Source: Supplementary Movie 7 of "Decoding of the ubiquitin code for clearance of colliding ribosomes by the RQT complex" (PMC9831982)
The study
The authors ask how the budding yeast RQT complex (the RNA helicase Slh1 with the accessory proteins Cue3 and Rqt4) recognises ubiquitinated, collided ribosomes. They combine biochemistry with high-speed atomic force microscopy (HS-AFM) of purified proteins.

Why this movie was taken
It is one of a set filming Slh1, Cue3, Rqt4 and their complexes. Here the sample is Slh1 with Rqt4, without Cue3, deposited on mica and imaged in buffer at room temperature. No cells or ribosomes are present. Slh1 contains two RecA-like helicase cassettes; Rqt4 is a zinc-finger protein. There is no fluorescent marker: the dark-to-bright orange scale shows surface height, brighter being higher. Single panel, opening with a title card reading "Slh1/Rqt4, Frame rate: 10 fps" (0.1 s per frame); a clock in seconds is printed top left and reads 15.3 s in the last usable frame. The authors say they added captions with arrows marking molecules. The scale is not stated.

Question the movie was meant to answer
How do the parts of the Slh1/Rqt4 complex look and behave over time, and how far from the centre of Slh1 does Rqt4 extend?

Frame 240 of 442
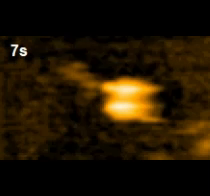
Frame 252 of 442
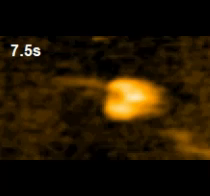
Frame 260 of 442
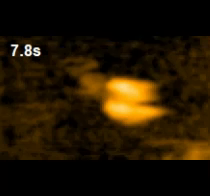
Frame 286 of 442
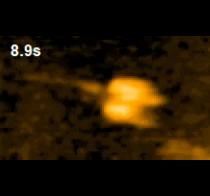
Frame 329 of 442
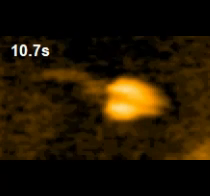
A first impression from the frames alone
The bridge joining Slh1's lobes switches sides, so the notch faces Rqt4 for several seconds. Seen: at 0.6 to 6.8 s the lobes are usually joined on the Rqt4 side and the cleft opens away from it. At 7.5 s the high ridge lies on the opposite side and a notch faces Rqt4. At 10 s Slh1 is a clear horseshoe open toward Rqt4, with related forms at 8.5, 8.9, 10.6, 10.7 and 11.1 s. The original cleft reopens at times within this period (7.8 and 8 s), so the state is mixed rather than locked. By 11.7 s the cleft faces away again. The notes treat this mainly as cleft filling, but the simultaneous loss of height on the Rqt4 side suggests mass changing sides. Inference: the cassettes may hinge between two faces, or the N-terminal segment may dock across the cleft while the Rqt4-side interface parts. An alternative cassette arrangement could expose or hide the surface Rqt4 uses.

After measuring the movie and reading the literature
Slh1's cleft fills on one side for seconds
In one filmed molecule of the yeast helicase Slh1 bound to Rqt4, the groove between its two lobes filled in on the side away from Rqt4 for about four seconds, but the bridge did not move from one side to the other, and whether a lobe leaned in or a floppy tail settled there is undecided.

The first reader saw the bridge between Slh1's lobes jump from the Rqt4 side to the far side between about 7.5 and 11 s. A sustained shape change is there, in one event in one molecule, but the bridge does not jump. What causes it could not be tested here: that needs simulated poses, retrace images and more molecules.

In 154 distinct scans, the far side of the cleft rises from about 1.6 to 2.6 nm during 7.4-11.2 s and then falls to 2.1 nm, while the Rqt4 side loses only 0.3 nm. The far side is the higher one in 25 of 39 scans inside the window and 8 of 115 outside. The two sides do not trade: their detrended correlation is 0.01 and there is no bimodality. The reader's first refutation criterion is met. The notch facing Rqt4 is mostly a shallow indentation, slightly deepened, that stands out once the rest of the cleft fills.

The far ends of both lobes lose height while total signal stays level, and the upper lobe's crest leans into the cleft in 37 of 39 window scans against 15 of 110 others. I first read this as a lobe tilting. A stricter check weakened that: on pixels that do not overlap the cleft, the tilt is about 6 degrees, matched by 5.9% of time shifts, and scarcely follows the cleft scan by scan (0.17).

The alternative is that Slh1's tethered N-terminal segment settles in the cleft. The paper's predicted structure draws it over that gap, it moves on this side in Slh1 alone, and the molecule lacking it has no lasting crest changes, while full-length Slh1 alone does. Against it, a separate flap is visible in 5 of 34 window scans with a filled cleft, though the flap is unlabelled and rarely detected. I put this at 40%, lobe tilt at 35%, and an imaging effect along the fast axis at 20%.

The one-sided switch appears in 0 of 2 other movies scored, each a single molecule, and Rqt4's amount, reach and position are unrelated to it. Nothing links it to Rqt4.

The paper does not report it. Its figures for this complex show stills, the first 0.5 s and Rqt4 distances. It does report N-terminal mobility, and cryo-EM already describes loosely joined lobes, so either explanation would be unsurprising.

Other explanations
Imaging effects (parachuting along the horizontal fast axis, feedback or tip change): about 20%. For: the change lies on the trailing side and only one scan direction is shown. Against: cleft rises while adjacent tails fall, then partly reverses; left edges and total signal steady.
True see-saw of the bridge between two faces (reader's reading): about 5%. Against: no anticorrelation, no bimodality, small loss on the Rqt4 side. For: L is lower in the window (-0.32 nm against the rest; 2% of circular shifts match).
Rqt4 drives or follows it: not supported; Rqt4 amount, reach and vertical position correlate with R at |rho| 0.14 or less.

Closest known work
Nearest opened: PMC9938168 (passages), cryo-EM of yeast RQT on ribosomes. Same protein: bi-lobed arch, few inter-cassette contacts, N-terminal 1-217 unresolved. Differs: static, ribosome-bound; C1/C2 concern the ribosome-bound complex. Left as new: one time-resolved cleft-filling episode in free Slh1/Rqt4.
PMC9831982 (source, opened): reports N-terminal fluctuation in Slh1 alone and its loss in Slh1dN, which would largely cover explanation A; does not report cleft filling.
PMC10076317 (passages opened): ASCC3-TRIP4; suggests cassette separation would need a large rearrangement, and N-terminal regions can auto-inhibit. Static.
PMC8220420 (abstract opening only): inter-cassette allostery in Brr2, not imaging.
PMC12785683 (abstract opening only): HS-AFM of spontaneous domain opening/closing in apo P-glycoprotein; same kind of observation, other protein.

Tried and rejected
Side-switching and bimodality: rejected. Rqt4 coupling: none. Drift or tip broadening: left lobe edges stable. Duplicate frames removed. Peripheral-density threshold: passed in every frame, uninformative; replaced by a separate-peak detector. Overlapping-pixel tilt correlation: downgraded after the disjoint-pixel test. Trimer SD map: contaminated by captions and Cue3.

